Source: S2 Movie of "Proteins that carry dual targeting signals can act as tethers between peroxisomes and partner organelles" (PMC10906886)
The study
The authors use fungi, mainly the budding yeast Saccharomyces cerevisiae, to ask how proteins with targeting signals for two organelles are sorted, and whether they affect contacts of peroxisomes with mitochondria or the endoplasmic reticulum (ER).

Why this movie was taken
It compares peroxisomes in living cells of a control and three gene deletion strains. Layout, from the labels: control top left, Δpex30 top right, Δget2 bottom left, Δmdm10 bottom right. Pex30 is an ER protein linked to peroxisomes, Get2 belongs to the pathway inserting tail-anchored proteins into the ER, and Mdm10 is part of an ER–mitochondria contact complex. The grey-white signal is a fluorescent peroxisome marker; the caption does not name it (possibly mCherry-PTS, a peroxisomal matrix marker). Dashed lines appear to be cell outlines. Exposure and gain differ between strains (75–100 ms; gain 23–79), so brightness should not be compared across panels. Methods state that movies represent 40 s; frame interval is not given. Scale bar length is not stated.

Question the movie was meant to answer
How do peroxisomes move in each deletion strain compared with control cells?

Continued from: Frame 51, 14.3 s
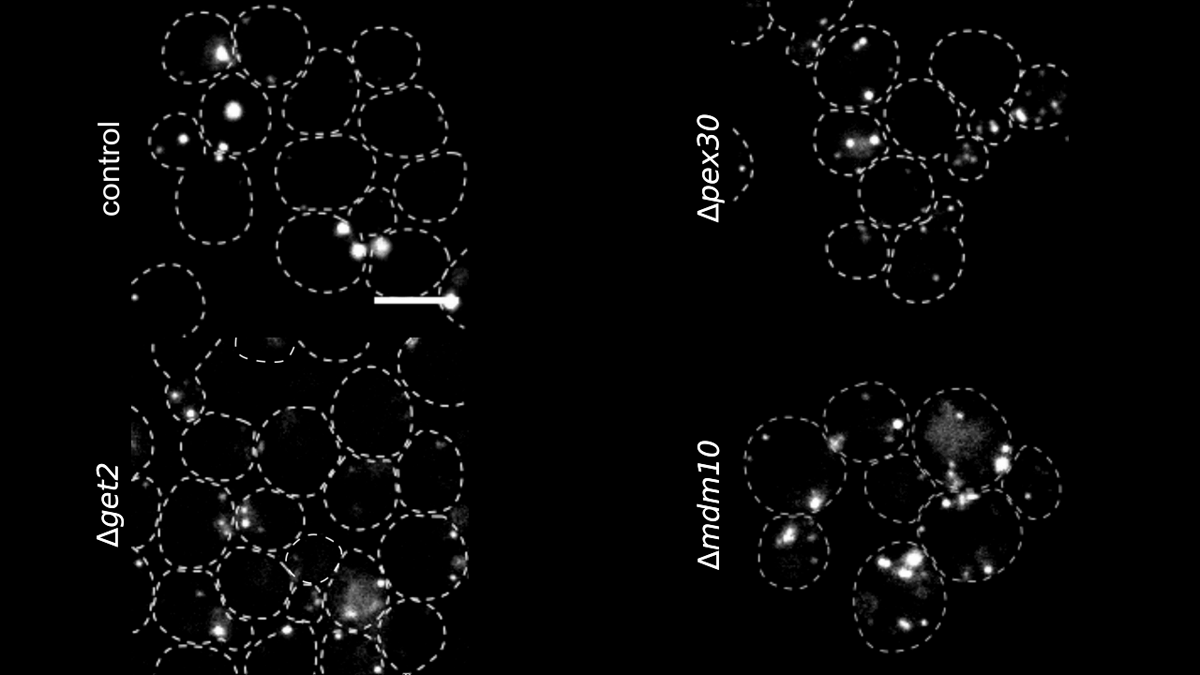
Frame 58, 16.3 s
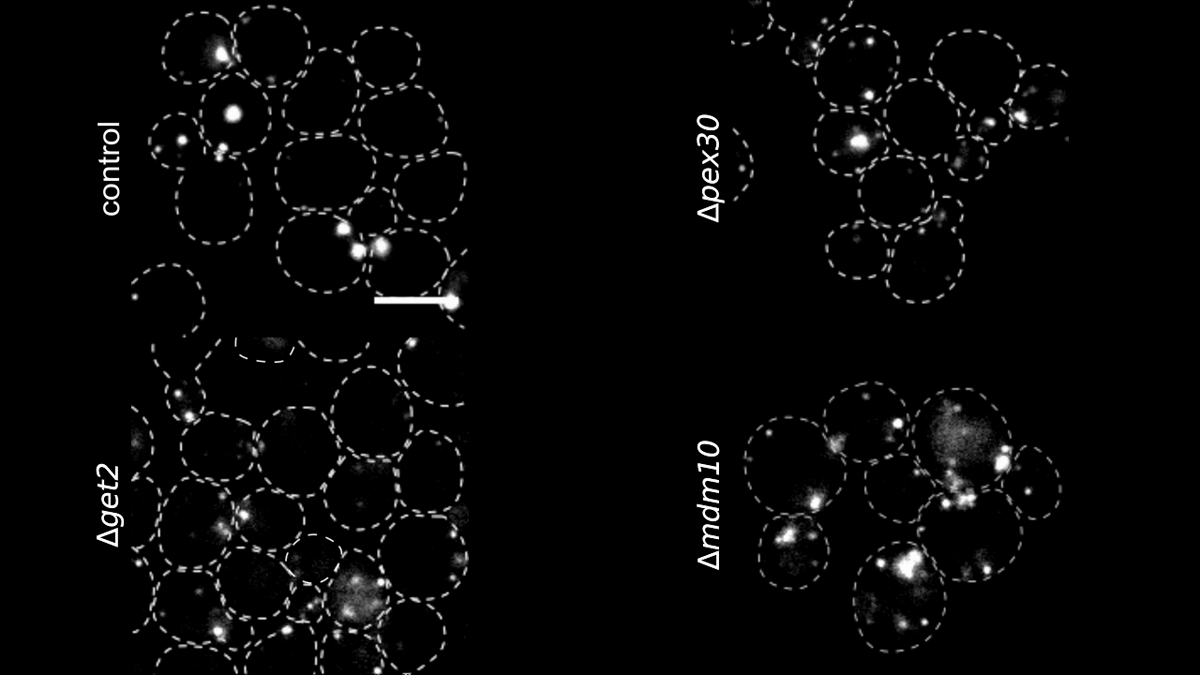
Peroxisomes in the hazy Δpex30 cell draw together. Between 14.9 and 15.4 s the separated pair gives way to one bright body flanked by two small peroxisomes, and by 16.3 s these have closed into a single bright mass. This is probably crowding or stacking in depth, since peroxisome fusion would be unexpected. In the lowest Δpex30 cell and its probable bud, spots blur or dim over the same step, while stationary peroxisomes elsewhere in this strain stay as sharp as before; the blurring therefore fits organelles moving through depth within individual cells better than a shift of the whole focal plane. In the cell above, the close upper pair spreads apart while the lower peroxisome stays put, showing real local freedom.

In Δmdm10, the lowest cell's cluster tightens again after opening, supporting loose association, and the hazy cell's upper peroxisome fades as its cortical groups persist. The blur at the central cell's edge resolves from 15.1 s into a distinct peroxisome beside the hazy cell. In hazy Δget2, the upper internal peroxisome reappears.

Most control peroxisomes hold position, including the one that drifted inward, but faint companions emerge in the small control cell, probably by entering focus. No bud-directed run is visible.

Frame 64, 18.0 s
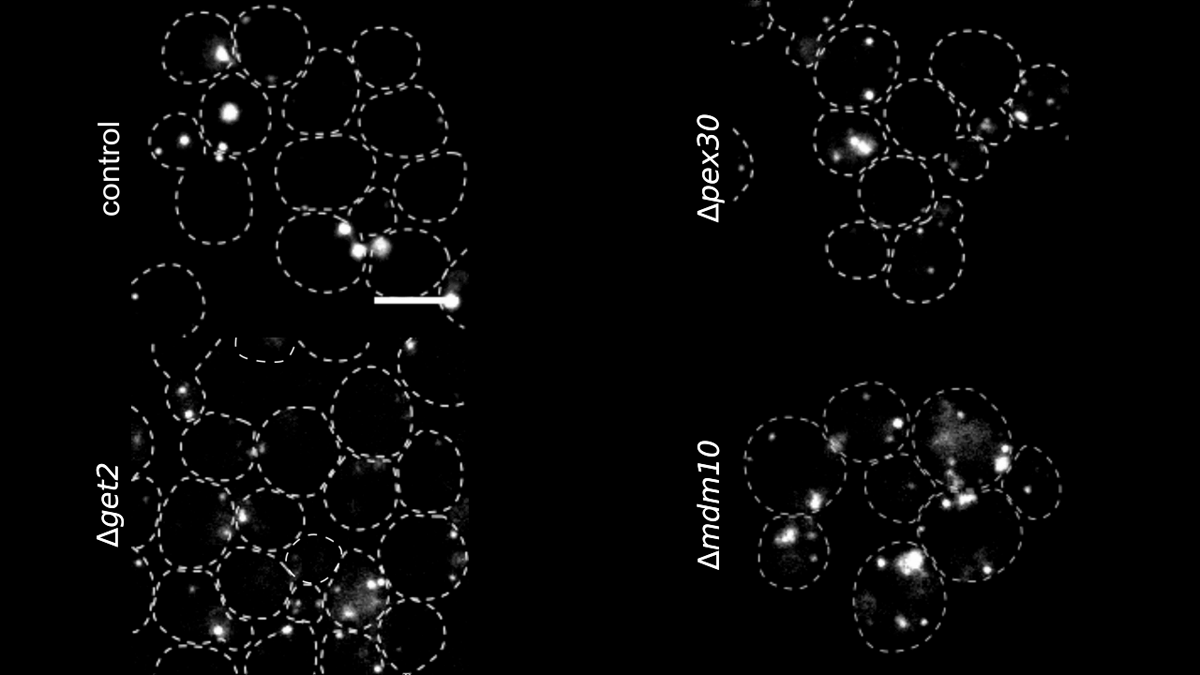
The crowded peroxisomes in the hazy Δpex30 cell loosen again. Their single bright mass stretches, briefly shows several bodies near 17.1 s, regroups, and by 18.0 s is a diagonal pair with a smaller peroxisome apart near the cell edge. Reopening within two seconds supports crowding or stacking over fusion. In the lowest Δpex30 cell, a peroxisome sharpens in the interior at 17.1 s and then stays put, probably after returning through depth.

In hazy Δget2, the upper internal peroxisome travels outward: it sharpens from 16.3 s, moves stepwise toward the cell's side, and by 18.0 s lies beside an edge-bound neighbour. In the central Δmdm10 cell, the peroxisome at the edge starts inward from about 16.9 s, dimming as it goes. These excursions take about a second or two and have no evident bud to aim for, so they suit diffusion or being carried by ER or mitochondria, although a short Myo2 pull is possible.

The hazy Δmdm10 cell's upper peroxisome sharpens slightly inward and persists, consistent with confined bobbing, while the lowest cell's cluster stays together.

Control peroxisomes mostly hold position, with only slight drift of the one in mid-cell. No sustained run toward a bud is visible.

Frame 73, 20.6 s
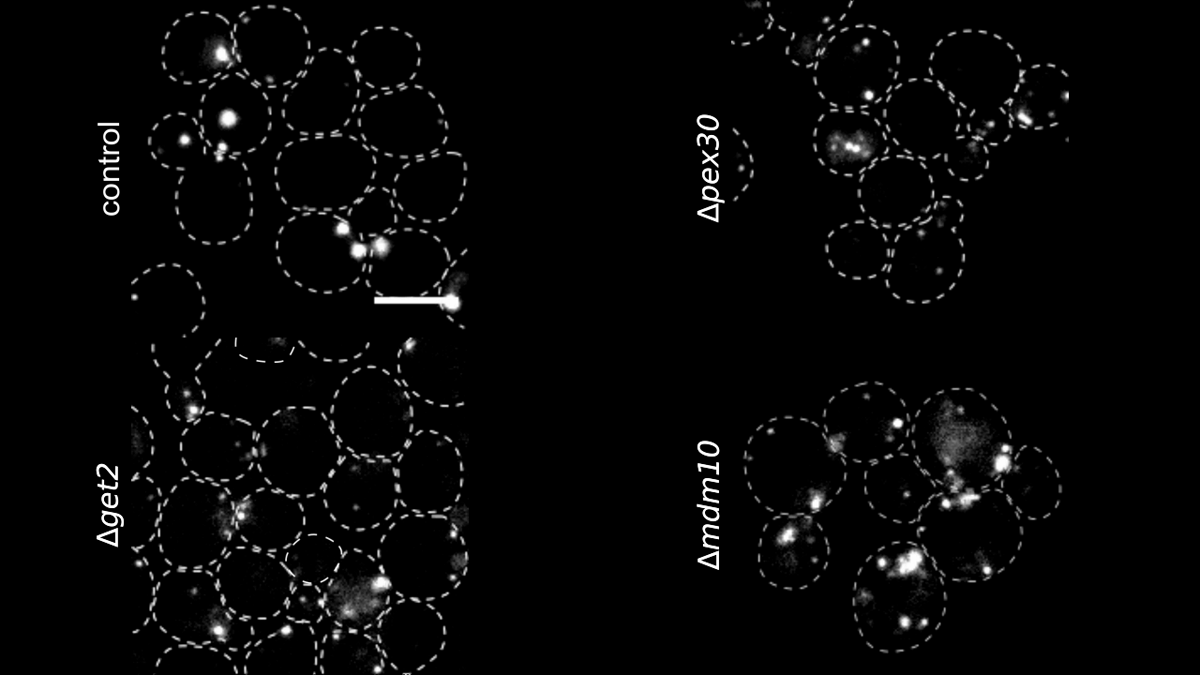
A peroxisome in the central Δmdm10 cell completes a clear inward journey: having left the edge beside the hazy cell, it reaches mid-cell by 20.6 s, about a third of the cell's width from where it started near 16.3 s. Its pace is only about a tenth of a cell width per second and it heads away from the edge, so diffusion or carriage by a moving organelle is likelier than delivery to a bud.

The hazy Δpex30 cell's peroxisomes go through another round of gathering and loosening. The diagonal pair closes into one bright mass by 18.9 s, reopens at 19.7 s, and by 20.6 s is a spread of smaller, dimmer spots. Repeated reversal supports several separate organelles crowding or stacking in depth rather than fusion and fission. In the lowest Δpex30 cell, the interior peroxisome dims and shifts slightly before settling nearby, so it is less fixed than I said.

In the hazy Δget2 cell, the newly arrived peroxisome pivots beside its edge-bound neighbour and they merge optically into one brighter body. In the small Δget2 cell, the lower peroxisome, long at the edge, steps slightly inward at 20.6 s.

The Δmdm10 lowest-cell cluster stays together, and the hazy cell's upper peroxisome persists to 20.0 s before fading. Control peroxisomes barely move. No bud-directed run is visible.

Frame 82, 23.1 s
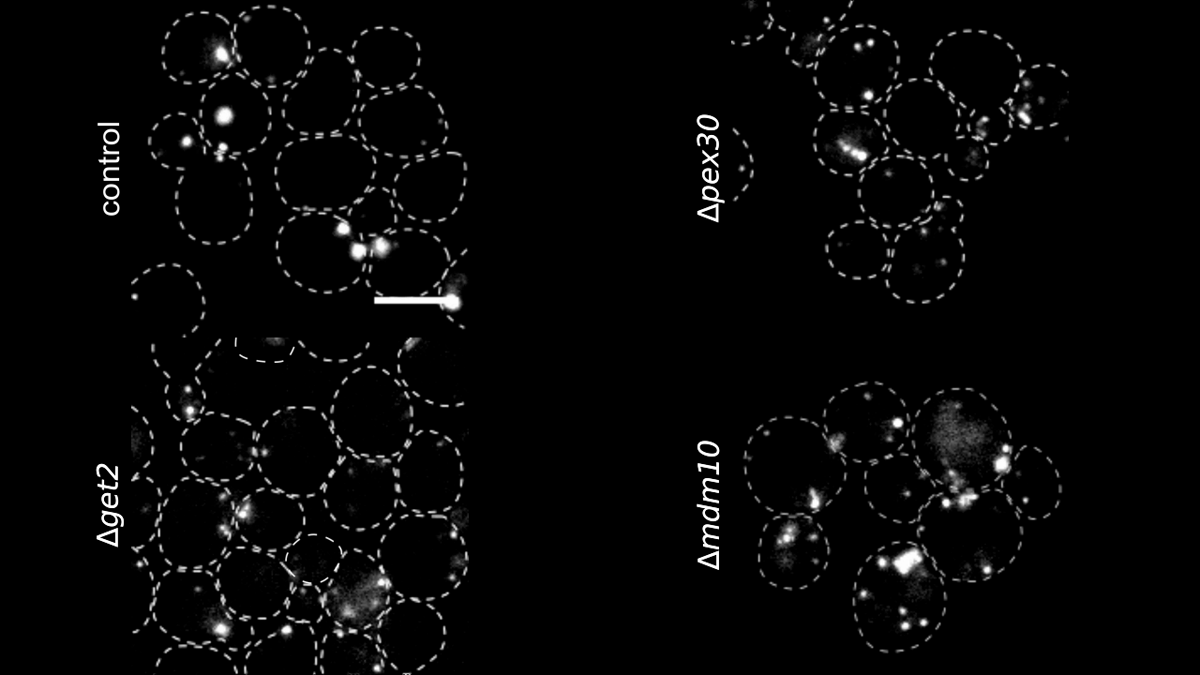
Peroxisomes in the hazy Δpex30 cell regroup once more: the dim spread closes into a bright mass near 21.4 s, opens, and by 23.1 s forms a short diagonal chain. Members that keep coming back together are probably confined to a shared region or loosely linked. In the cell above, the upper peroxisome is again a close pair while the lower one stays put.

In Δmdm10, the lowest cell's main cluster compacts into one elongated body as the pair beneath it becomes three spots, so neighbouring groups in one cytoplasm rearrange independently. At that cell's side, a peroxisome seen until recently as a blurred disc condenses into a small sharp spot while its neighbours keep their focus, showing slow movement of one organelle through depth. The central cell's peroxisome now stays near mid-cell. The hazy cell's upper peroxisome flickers and then nearly vanishes, fitting continued bobbing, and cortical groups persist.

In hazy Δget2, the bright edge-bound body dims to a smaller spot, which supports overlap rather than fusion earlier.

The control mid-cell peroxisome drifts back toward the side it came from, mostly after 21.7 s. This slow wandering fits slack within a tether or diffusion better than a motor-driven run; other controls barely move.

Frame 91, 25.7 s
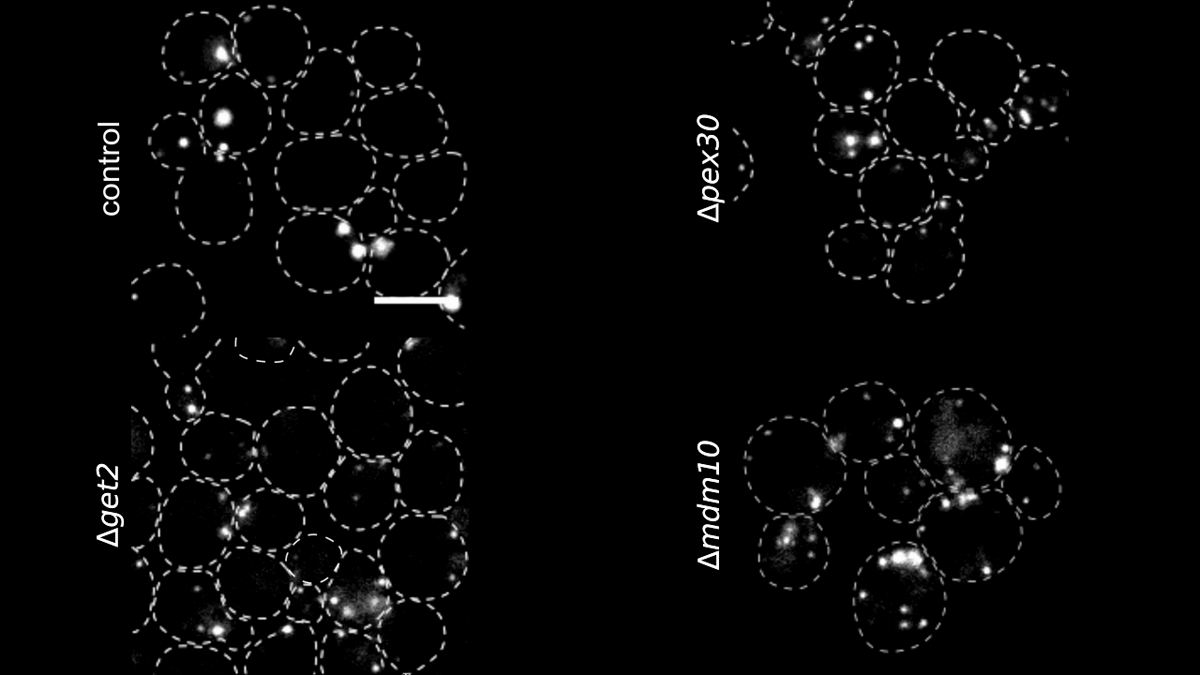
Peroxisomes in the hazy Δpex30 cell spread apart again, this time in resolvable steps. The diagonal chain bends by 23.4 s and straightens into a row of three by 24.0 s. The outermost then separates toward the cell edge, while the inner members become a small cluster, leaving two bright bodies and a fainter one at 25.7 s. This gradual rearrangement supports real movement of loosely linked or co-confined organelles, beyond focus changes. In the lowest Δpex30 cell, interior peroxisomes fade as one sharpens in the small adjoining cell, probably its bud. No peroxisome is seen crossing between them, so independent drift through depth is likelier than delivery by Myo2.

In Δmdm10, the lowest cell's compact cluster opens after 24.0 s into a row beneath the cortex, perhaps because its members share an attachment there. The hazy cell's upper peroxisome briefly returns at 24.6 s. In hazy Δget2, several internal peroxisomes sharpen late.

The small control cell's bright peroxisome shifts slightly inward; most other controls hold position.

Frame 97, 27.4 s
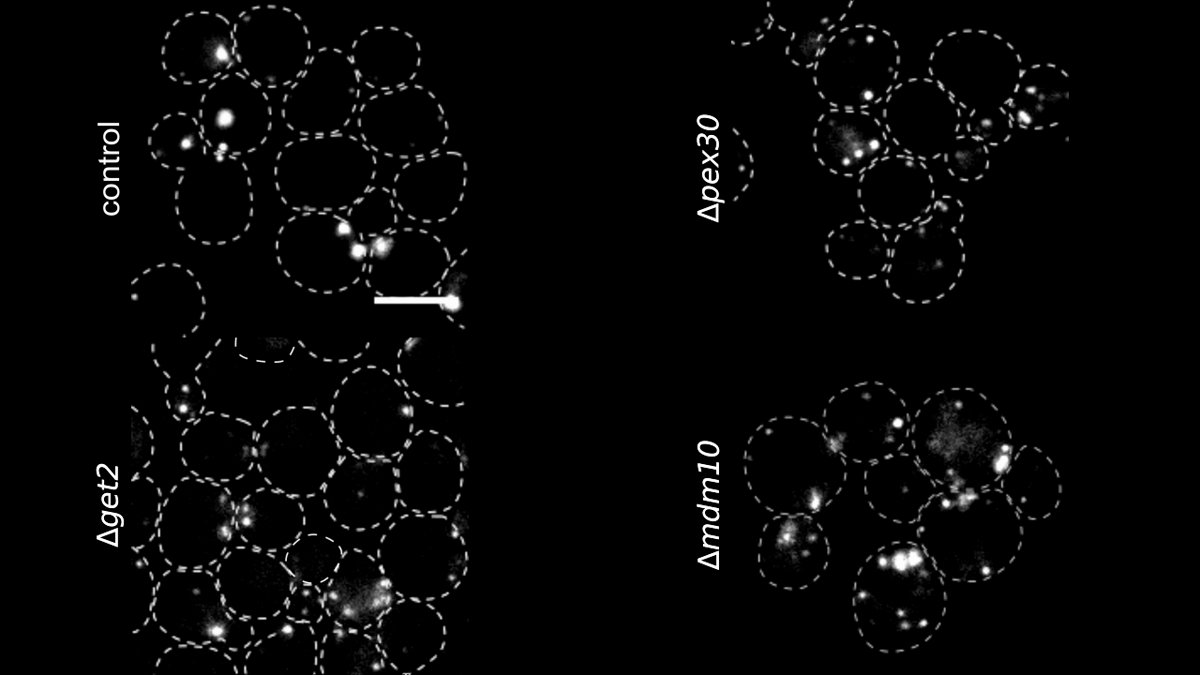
Peroxisomes in the hazy Δpex30 cell line up near the cell edge. The two bright bodies stay apart until 26.6 s, then the inner one closes on its outer neighbour by 26.9 s. By 27.4 s it lies lower, in a diagonal row of three alongside the adjoining cell. The outer member moves little, so perhaps it is held at the cortex while its neighbours are loosely linked to it; a slip along a shared membrane or cytoskeletal track would look similar.

In the small Δget2 cell, the lower peroxisome, already off the edge, moves about a quarter of the cell's width toward the midline between 26.3 and 26.9 s, so it was only temporarily restrained. A peroxisome appears at another Δget2 cell's edge at 27.4 s, at full brightness in one step, probably by entering focus.

In the hazy Δmdm10 cell, the upper peroxisome sharpens from 26.6 s and then dims, continuing its bobbing, while the lowest cell's cortical row tightens. Control peroxisomes creep only slightly.

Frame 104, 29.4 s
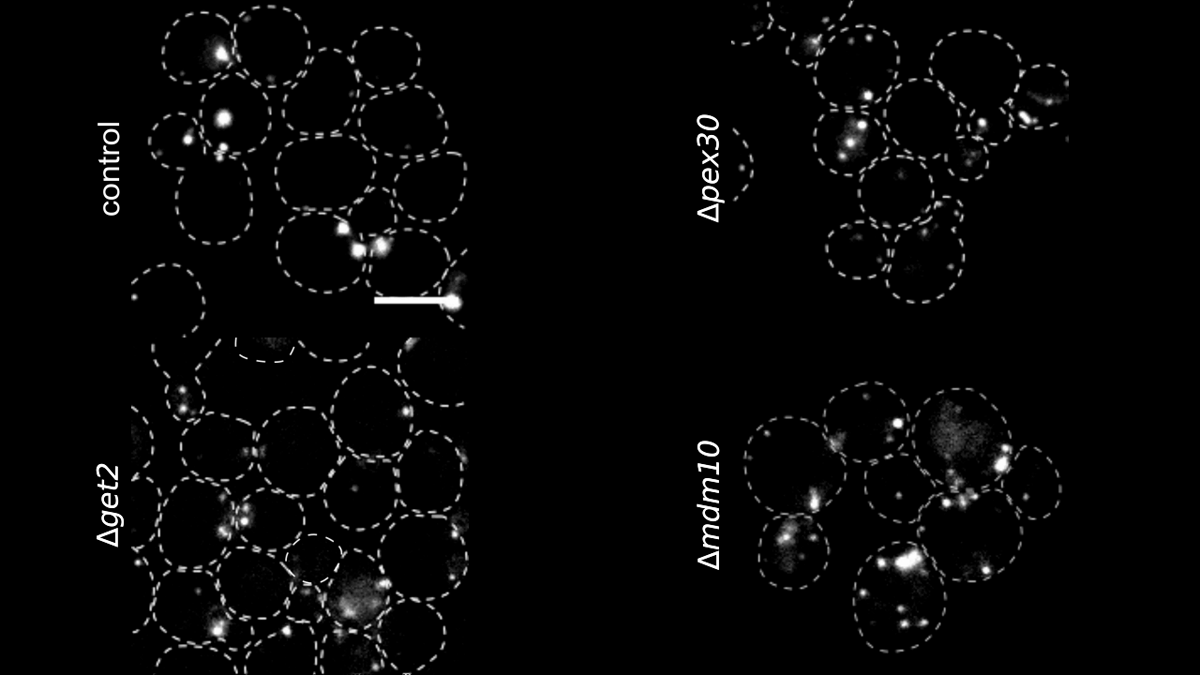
The hazy Δpex30 cell's peroxisomes swing as a loose row away from the cell edge. The outer member dims by 28.0 s, a spot lies higher along that side by 28.6 s, and by 29.4 s three peroxisomes form a steeper line through the cell's interior. If the outer spot is the same organelle throughout, it moved by about a third of the cell's width, so I was probably wrong to suggest it was held at the cortex. Keeping a row while turning fits organelles loosely linked together or riding a shared, moving membrane such as ER.

In the lowest Δpex30 cell, the interior peroxisome fades after 28.9 s and one appears at the nearby edge, by outward movement or exchange of focus.

In hazy Δget2, several edge peroxisomes blur or vanish, probably through depth movement. The hazy Δmdm10 cell's upper peroxisome dips inward at 28.0 s, returns, then fades, continuing its bobbing, while the lowest cell's row compacts. Control peroxisomes barely move.

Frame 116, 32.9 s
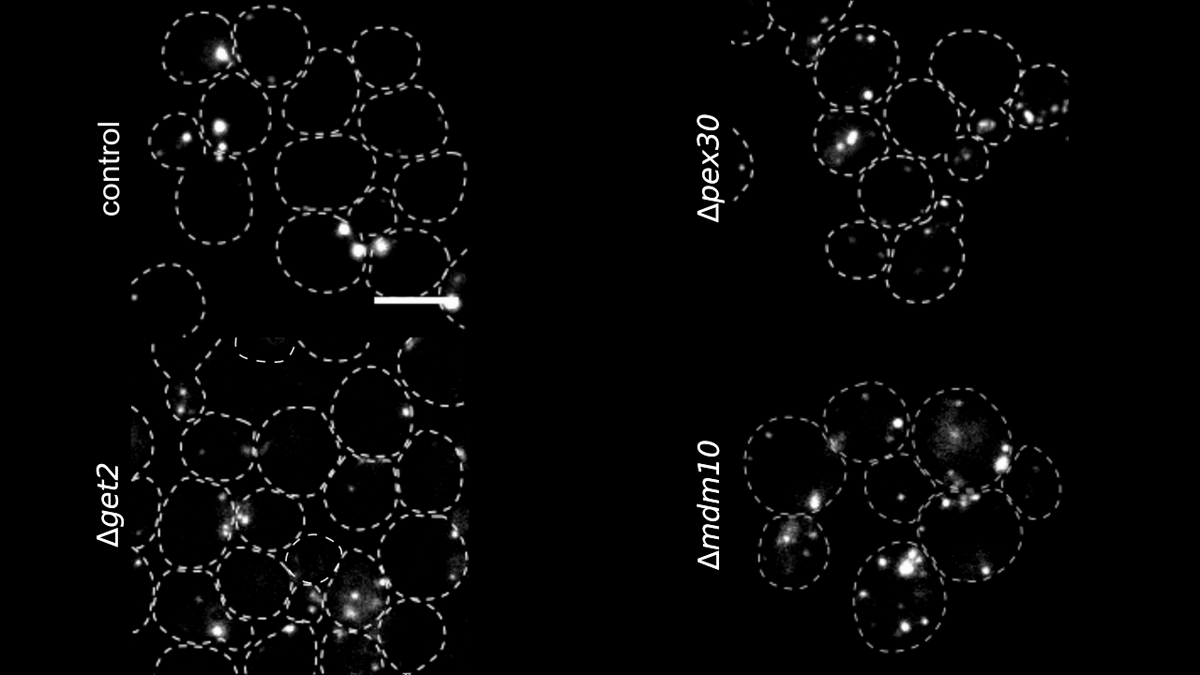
The hazy Δpex30 cell's peroxisomes go through another round of gathering and loosening. Their row shortens by 30.6 s and closes into a bright mass with a smaller companion by 31.1 s; by 32.9 s the mass has stretched into a close pair. Repeated regrouping again favours loose linkage or shared confinement. In the small cell adjoining the lowest Δpex30 cell, probably its bud, a peroxisome brightens from 31.7 s near the edge, without any visible crossing, so entry into focus is likelier than delivery by Myo2.

The control mid-cell peroxisome creeps steadily toward those at the cell's base, by about an eighth of the cell's width in 3.5 s. Mid-cell was therefore not a stable resting place; slow diffusion or drift of an attached organelle fits this pace better than a motor-driven run.

In Δmdm10, the lowest cell's cluster compacts, then opens after 31.1 s into several bodies, while a spot emerges centrally in the hazy cell. Internal peroxisomes sharpen in hazy Δget2, probably by entering focus.

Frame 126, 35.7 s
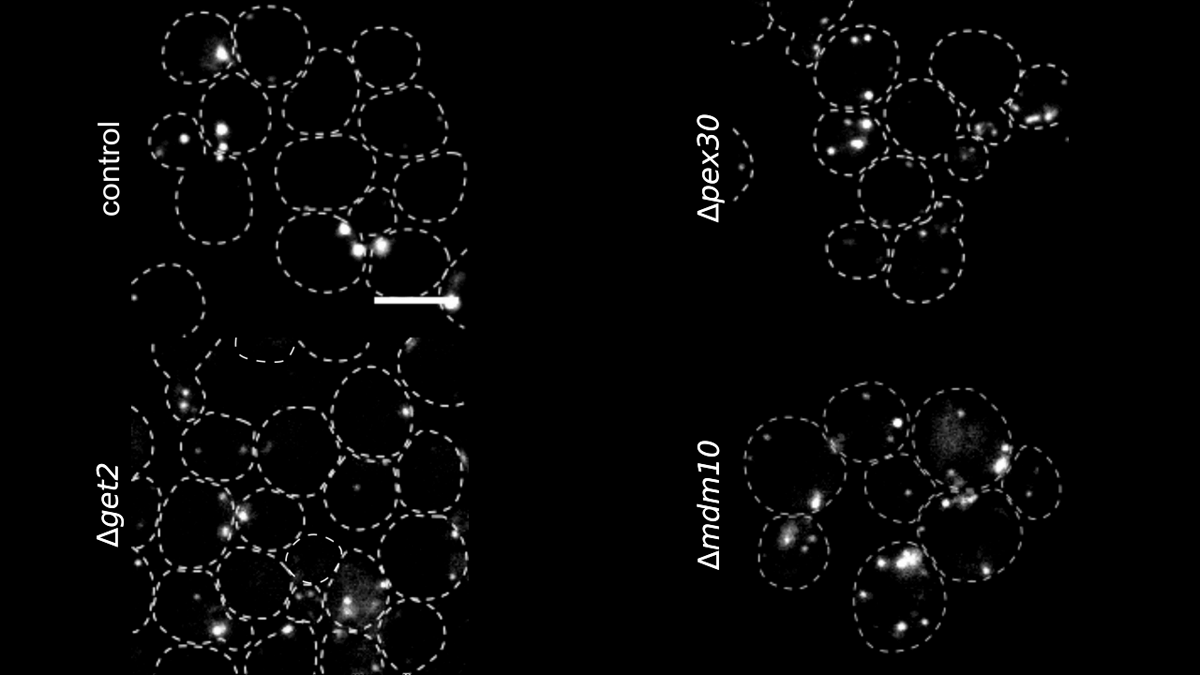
The hazy Δpex30 cell's peroxisomes now spread widely enough to show how many there are. The close pair becomes a row by 33.4 s, contracts at 34.3 s, then opens by 34.9 s into at least five bodies. By 35.7 s bright ones lie near the outer edge, in mid-cell and toward the opposite side. The earlier "mass" was therefore several organelles crowded together, and any linkage between them must be loose enough to stretch across much of the cell. In the far-side Δpex30 cell, the elongated group at the base swings round and lines up with its neighbours along the base, so the lively behaviour is not confined to the hazy cell.

In the probable bud of the lowest Δpex30 cell, the bright peroxisome dims after 33.4 s and fainter spots appear nearer the neck. It may have drifted back or left focus.

In Δmdm10, the lowest cell's cluster spreads along the cortex by 34.3 s, then tightens while one member stays apart. The hazy cell's central spot fades as one sharpens near its top.

In the small control cell, a dim peroxisome leaves the bright one at about 33 s and crosses to the edge-bound one by 34.3 s, the reverse of the earlier crossing, so control peroxisomes also travel within their cells. The control mid-cell peroxisome creeps only slightly toward the base.

